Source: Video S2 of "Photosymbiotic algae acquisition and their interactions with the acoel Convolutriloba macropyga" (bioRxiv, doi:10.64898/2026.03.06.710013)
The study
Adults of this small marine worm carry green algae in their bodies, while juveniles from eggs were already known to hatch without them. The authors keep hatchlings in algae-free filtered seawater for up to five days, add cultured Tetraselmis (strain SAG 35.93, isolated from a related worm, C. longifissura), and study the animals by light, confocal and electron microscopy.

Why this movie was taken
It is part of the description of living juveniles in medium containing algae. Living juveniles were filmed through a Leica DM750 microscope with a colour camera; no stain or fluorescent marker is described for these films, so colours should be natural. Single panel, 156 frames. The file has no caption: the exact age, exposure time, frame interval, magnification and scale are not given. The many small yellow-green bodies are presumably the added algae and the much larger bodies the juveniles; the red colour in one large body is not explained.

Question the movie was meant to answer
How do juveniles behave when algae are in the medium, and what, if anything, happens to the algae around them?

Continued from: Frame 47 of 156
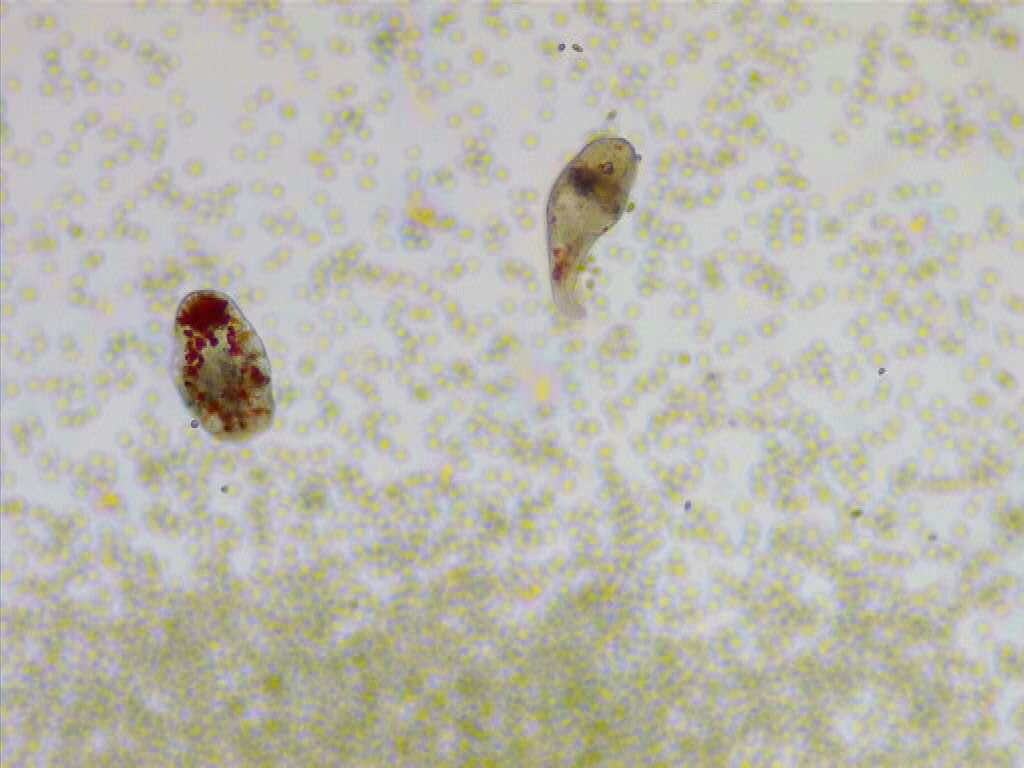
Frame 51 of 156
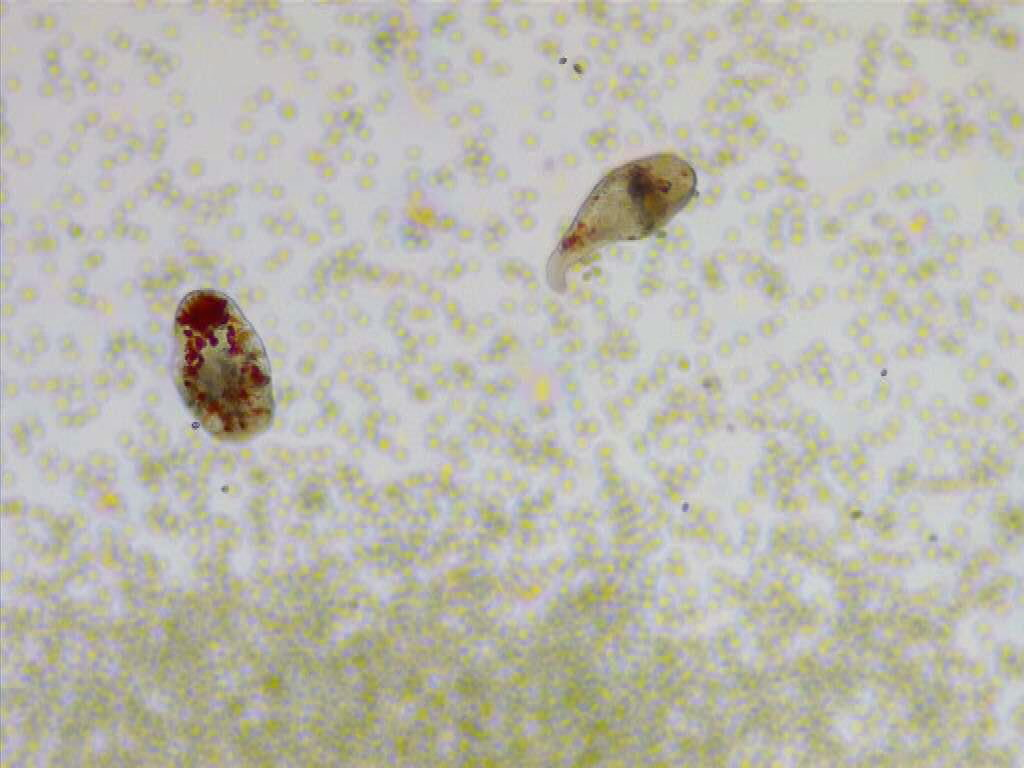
The active juvenile swims forward while keeping up the same turn, and its head now leads well away from the pigmented juvenile. The tail tip swings the opposite way steadily, at about a twentieth of a body length per frame, and the head makes its largest sweep at the end. Flank muscles shortening along the concave side, with cilia pushing, still explain this. The dark-rimmed structure keeps its place beside the dark mass through the whole turn, so it is probably inside the body; its brownish tint favours a pigmented inclusion over the statocyst.

The single particle drawn toward the head disappears almost at once. A faint, defocused body later appears beside the outer flank and could be the same particle swept back, but its path is not traceable, so uptake is neither shown nor excluded. The body on the head's edge rides along through the turn, which favours adhesion or a persistent boundary current. The plausible flank alga also travels outside, and the separate pair keeps approaching. The tail algae, lawn and pigmented juvenile barely move.

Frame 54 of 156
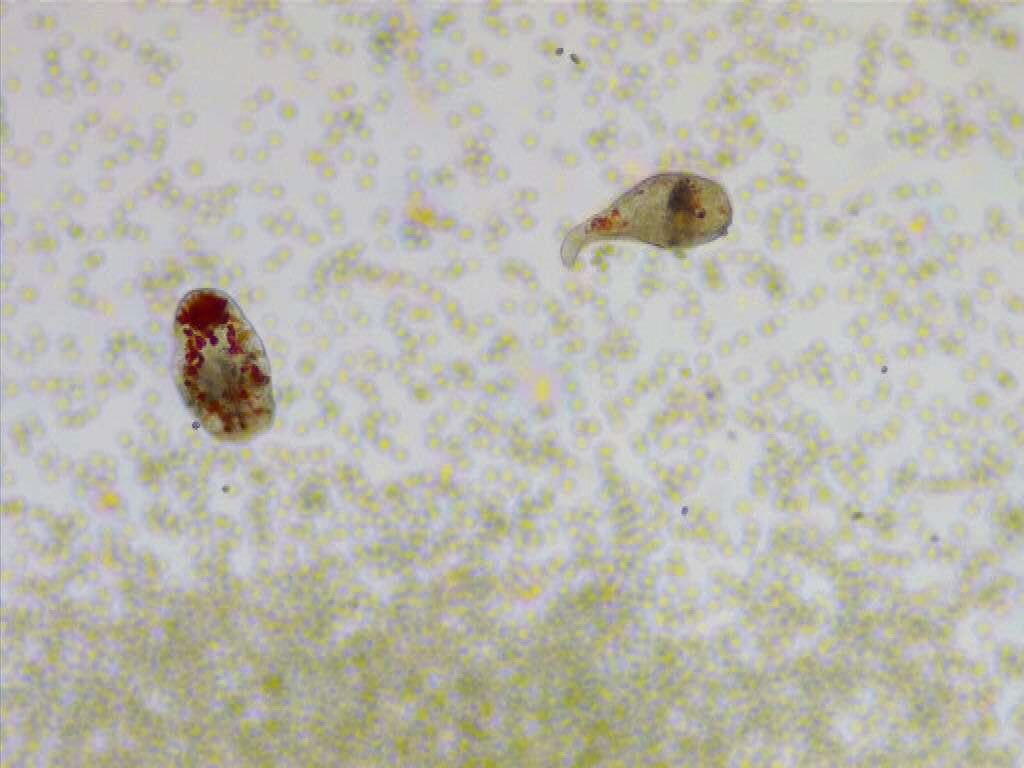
The active juvenile carries on the same tight turn but slows after a fast start. Its head swings round and moves slightly forward while its tail tip swings the other way, and the flank stays concave beside the hooked tail. Inner-flank muscles probably stay shortened there. The structure beside the dark mass now looks reddish, with smaller specks of similar tone scattered nearby, which supports pigmented inclusions over a single midline statocyst, though their content is unknown.

The algae beside the tail now move too, shifting with the swinging tail into its concavity. Entrained water could do this, and so could weak sticking. The body on the head's edge and the plausible flank alga still ride along outside. The separate pair reverses and drifts away, while particles on the side the head turns toward also shift slightly outward, so stirring explains the flow better than a steady feeding current. No uptake is visible, and the pigmented juvenile and settled lawn stay still.

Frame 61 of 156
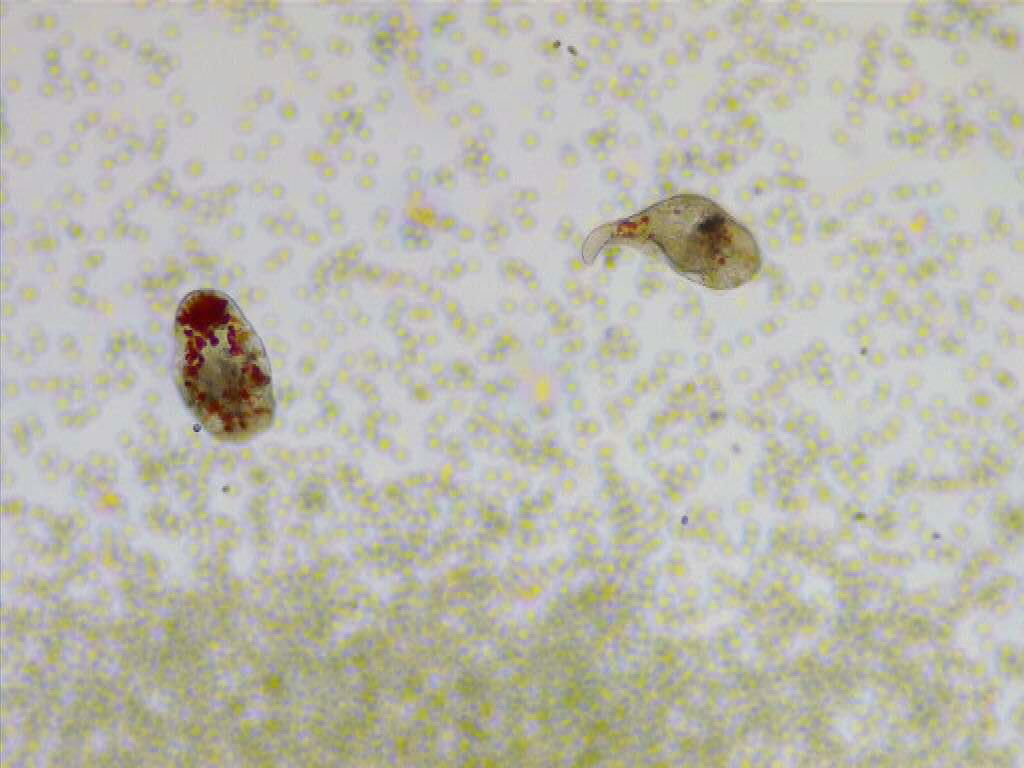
The active juvenile loses about half its speed and more than half its turning rate, and its hooked tail now follows the body forward instead of swinging the opposite way. Weaker bending with continued ciliary thrust would explain the change, while the shortened inner flank still steers. The bend deepens behind the trunk into an S-shape with the tail hook, so different body regions are probably contracting on opposite sides. Along the inner flank a thin translucent margin unrolls beyond a dark line, probably an edge of the flat body that had been curled under. The reddish inclusions spread into a row beside a more compact dark mass, which fits a slight roll.

The plausible flank alga and the body on the head's edge are lost early, as this margin turns. It could have hidden either one, so neither loss shows uptake. Particles on the inner side of the turn are pushed away, while those beyond the head and outer flank move in. One comes close to the outer flank, then is passed by, still outside. This opposite flow fits water displaced on one side and refilling on the other. The pigmented juvenile and lawn remain still.

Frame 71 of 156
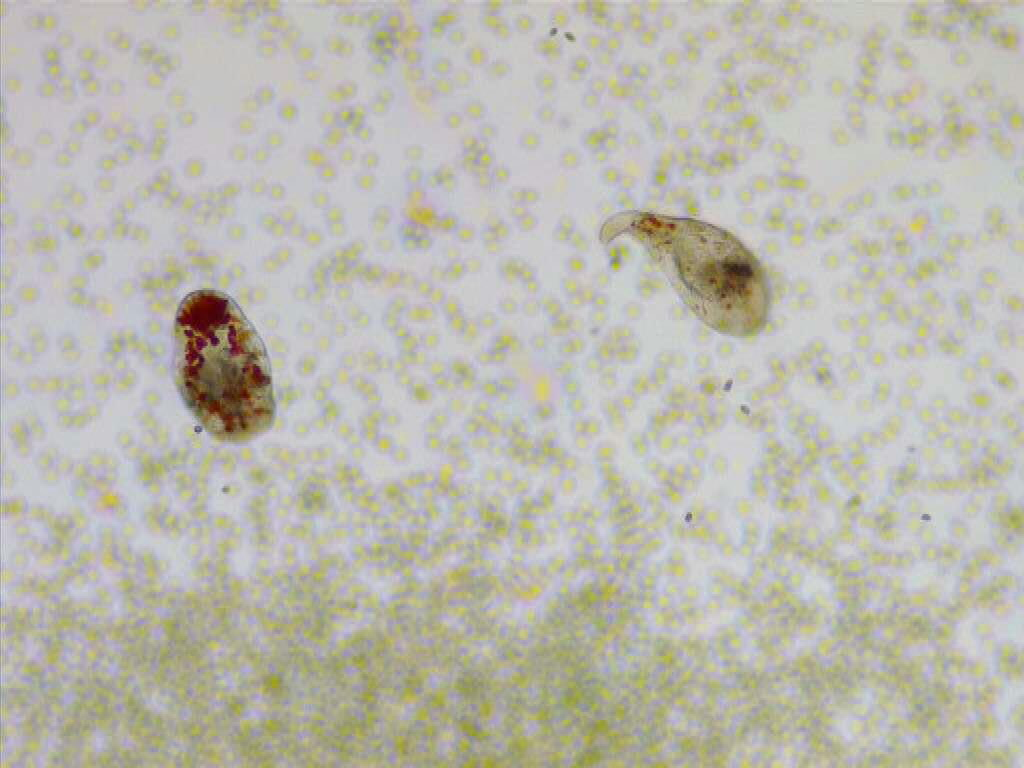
The active juvenile straightens its trunk while still steering the same way, so the strong S-bend opens and the body becomes a longer teardrop with a hooked tail. The inner-flank muscles behind the trunk probably relax as cilia keep pushing. Head and trunk advance steadily, with the largest step at the end, and the tail tip keeps following behind. The translucent inner margin widens beside the dark line, as the body edge uncurls or the worm rolls.

A suspended particle beyond the outer flank moves quickly toward the worm, blurs and is lost near it early on; it probably left focus or was covered, and uptake is not shown. A pair ahead of the head hardly moves at first, then comes in faster and sharpens as it rises or sinks into the focal plane. More distant particles on that side also move toward the worm, while a pair behind its outer flank drifts away, which fits water drawn in ahead and expelled behind. The algae in the tail hook barely move while the tail slides past them, so they are not stuck to it. The pigmented juvenile and settled lawn remain still.

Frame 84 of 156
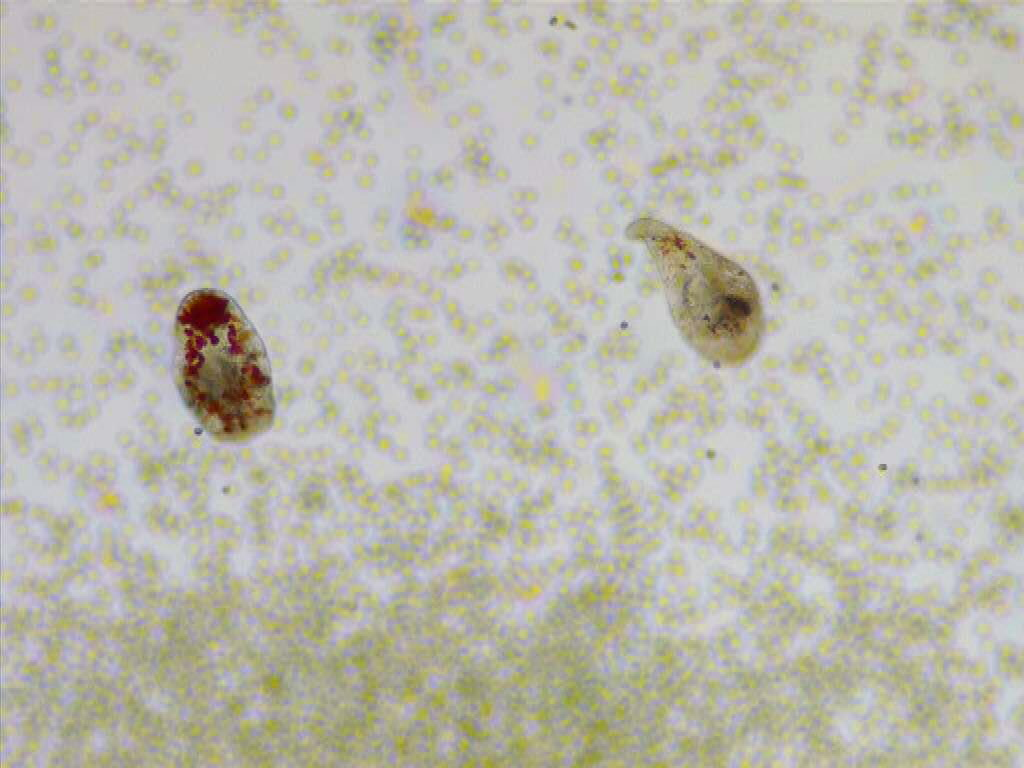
The active juvenile swims forward through the same turn, drawing water toward its head and sending it back along the body. Its trunk straightens and the tail hook opens as the tail follows, so the bending muscles are probably easing while cilia keep up the thrust. The head advances most in mid-interval.

The approaching pair reaches the head margin and is lost, then a single particle appears beside the inner flank and moves backward and outward, slowing with distance. It is plausibly one of the pair swept past; the other cannot be traced. More particles follow. One ahead speeds up as it nears the head, another ends at the head margin, and one appears beside the outer flank. This is now stronger evidence for sustained ciliary flow that brings cells to the head, though no uptake is visible.

The algae by the tail are left behind as it withdraws, which weakens the sticking idea. The pigmented juvenile and settled lawn remain still.

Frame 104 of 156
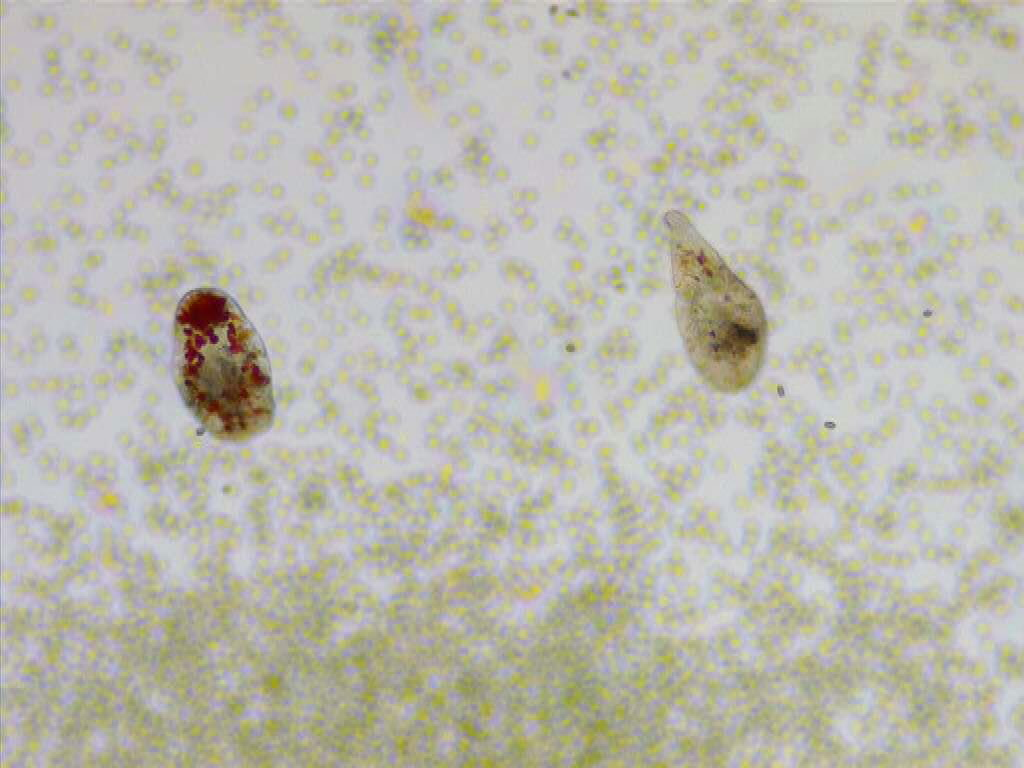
The active juvenile now pumps water past itself more than it travels. Its head creeps forward, gaining most ground only at the end, while several suspended bodies ahead move in much faster and speed up near it. Backward-beating cilia on a slowly moving body would produce this. Some incoming bodies look oval and change orientation, as tumbling *Tetraselmis* cells might, though their identity is unproven.

Bodies reach the head and outer flank one after another. One briefly sits on the flank margin before it is lost, so entry, overlap and defocus all remain possible. The particle beside the inner flank drifts outward and slows, as expected when the current weakens with distance.

Around frames 97-101 the worm briefly shortens and a sharp arched crease crosses its trunk behind the dark mass, probably a shallow fold between front and tail. It then fades as the tail swings outward, its hook opens and the body lengthens again, so the muscles that made the fold probably relax.

The pigmented juvenile stays still, and particles beside it barely move, so it probably drives little flow, unless those particles are settled or stuck.

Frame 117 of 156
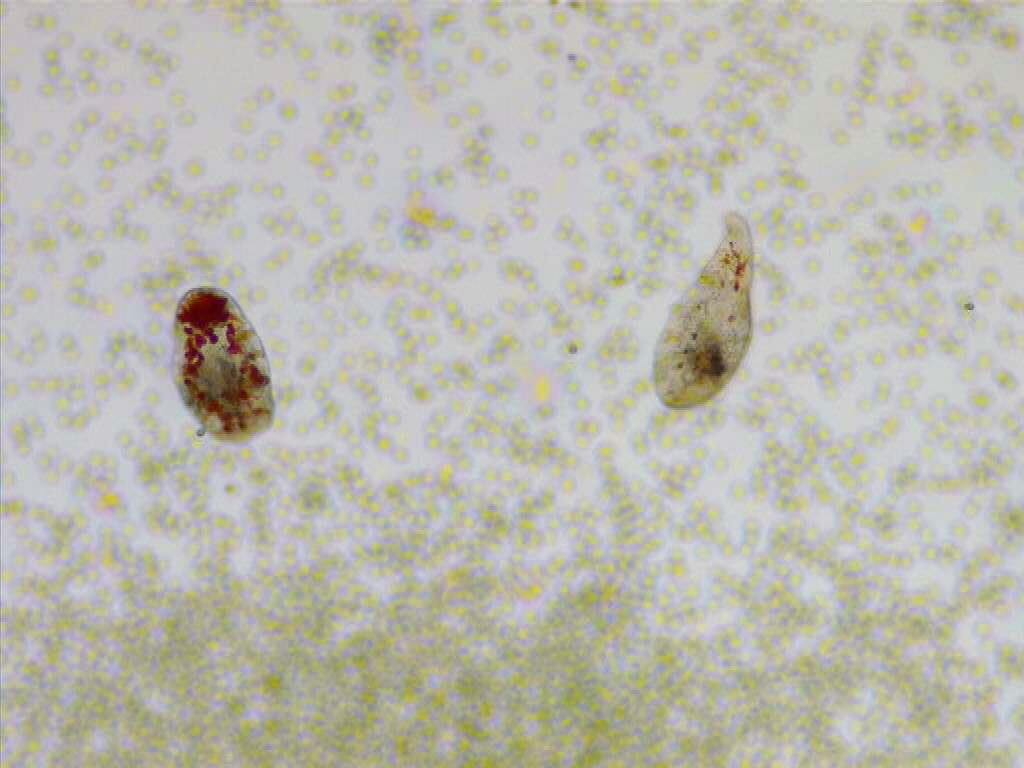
The active juvenile now pivots more than it travels: its head swings toward the pigmented juvenile's side while its tail sweeps the opposite way. The turn is slow at first, then quickens as the inner flank becomes concave and folds, and the tail hook forms again before easing. Inner-flank muscles are probably contracting afresh while cilia keep beating. The dark mass moves toward mid-body as the tail inclusions approach the outer margin, so the worm probably rolls slightly too. A clear round body like the one seen earlier resolves ahead of the dark mass, and statocyst and vacuole both remain possible.

Of the two bodies nearing the head, one disappears early. The other, or its partner, shows green near the outer flank, then appears farther back and outward, blurring as it goes. It is plausibly an alga carried past the worm rather than eaten.

Yellow-green spots now show along the inner flank. Some hold nearly still while the body moves, so they are algae seen through or beside translucent tissue. One beside the dark mass instead travels with the body, over ground that was empty before. It could be an alga held against or inside the worm, or a yellowish inclusion. The pigmented juvenile and settled lawn remain still.

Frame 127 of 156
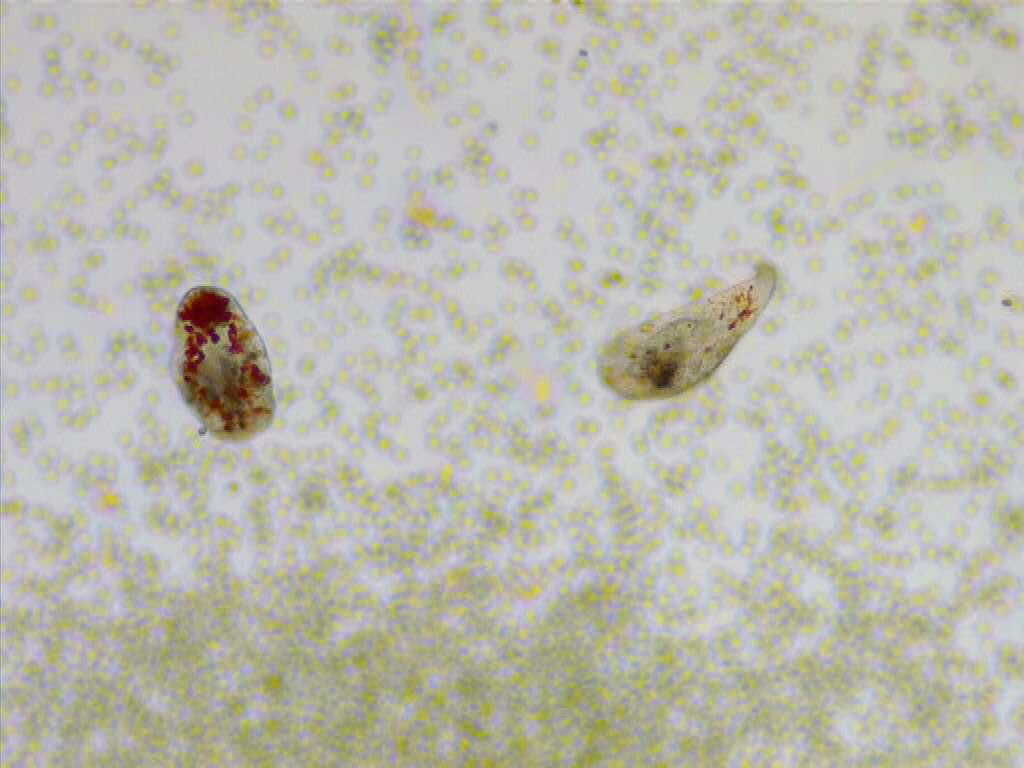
The active juvenile continues its pivot, swinging its head toward the pigmented juvenile's side while its tail sweeps the opposite way, with only modest forward travel. The swing is fastest at the end, so unequal flank-muscle shortening probably still steers while cilia push. The dark arched line reappears along the inner trunk as the body rolls or folds. It probably marks a thin body margin turning over, though an internal tissue boundary is possible. The yellow-green spot at the inner flank keeps the same place in the body through the swing, so it is carried by the worm, in a fold, on the surface or inside. At the end the head loses sharpness as it tilts out of focus.

The single particle in front of the head moves in, speeding up as the head approaches, which again fits ciliary inflow. It pales while still clear of the head and is then lost, so defocus explains its disappearance at least as well as uptake. On the tail side, the distant particle keeps drifting outward, consistent with displaced water and backwash. The pigmented juvenile, the particle at its margin and the settled lawn barely move.

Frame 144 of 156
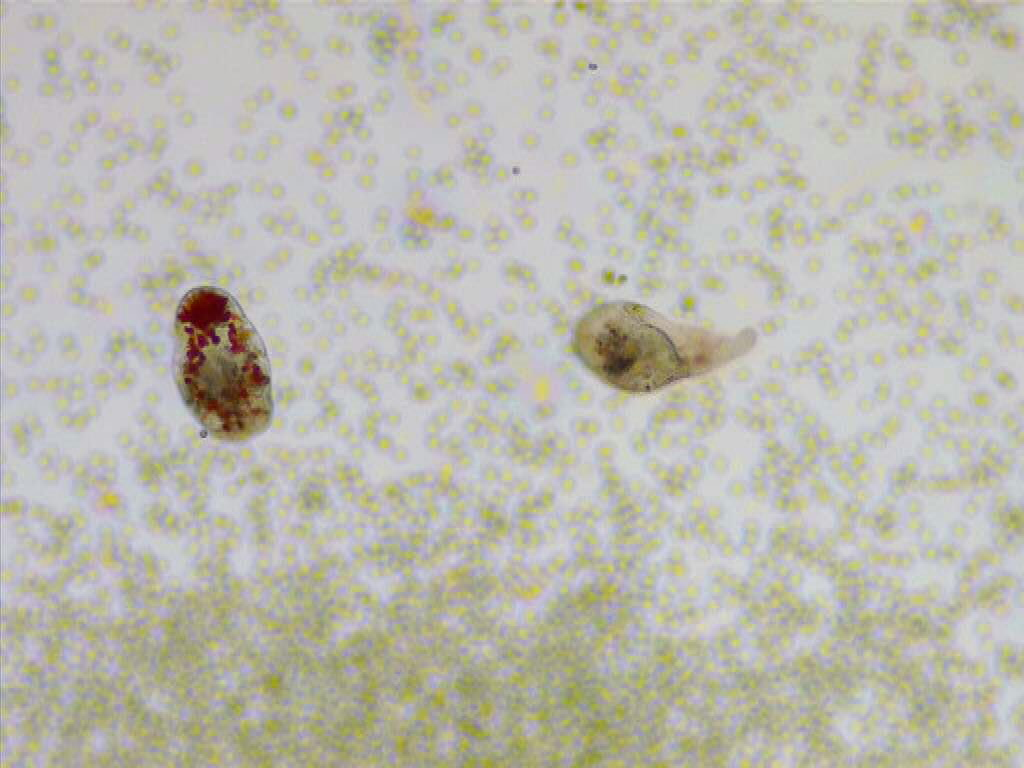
The active juvenile keeps pivoting, but now folds across its trunk, so its front shortens into a rounded lobe while the tail swings and loses focus. The arched line lengthens into a continuous, sharp crease reaching the far flank, with a paler tail behind it. This strengthens the folded-margin reading and makes an internal tissue boundary less likely. Body-wall muscles probably bend the front over the rear, so the tail lies at another depth. The head advances only slightly.

The yellow-green spot still travels with the inner margin and now looks sharp with a dark rim, about as large as an alga, but whether it is an alga or an inclusion, outside or inside, cannot be told.

An oval particle approaches the head from the pigmented juvenile's side, accelerates and reaches the margin in mid-interval, then is lost. The front edge lies well ahead of the mid-ventral mouth, so the worm more probably covered it than swallowed it there. Two particles farther off on the other side also move in, the nearer one faster late, while one beyond the tail drifts out of view. Ciliary inflow at the head therefore persists during folding. A small algal clump beside the flank loosens into distinct cells, perhaps sheared by this flow. The pigmented juvenile and settled lawn stay still.

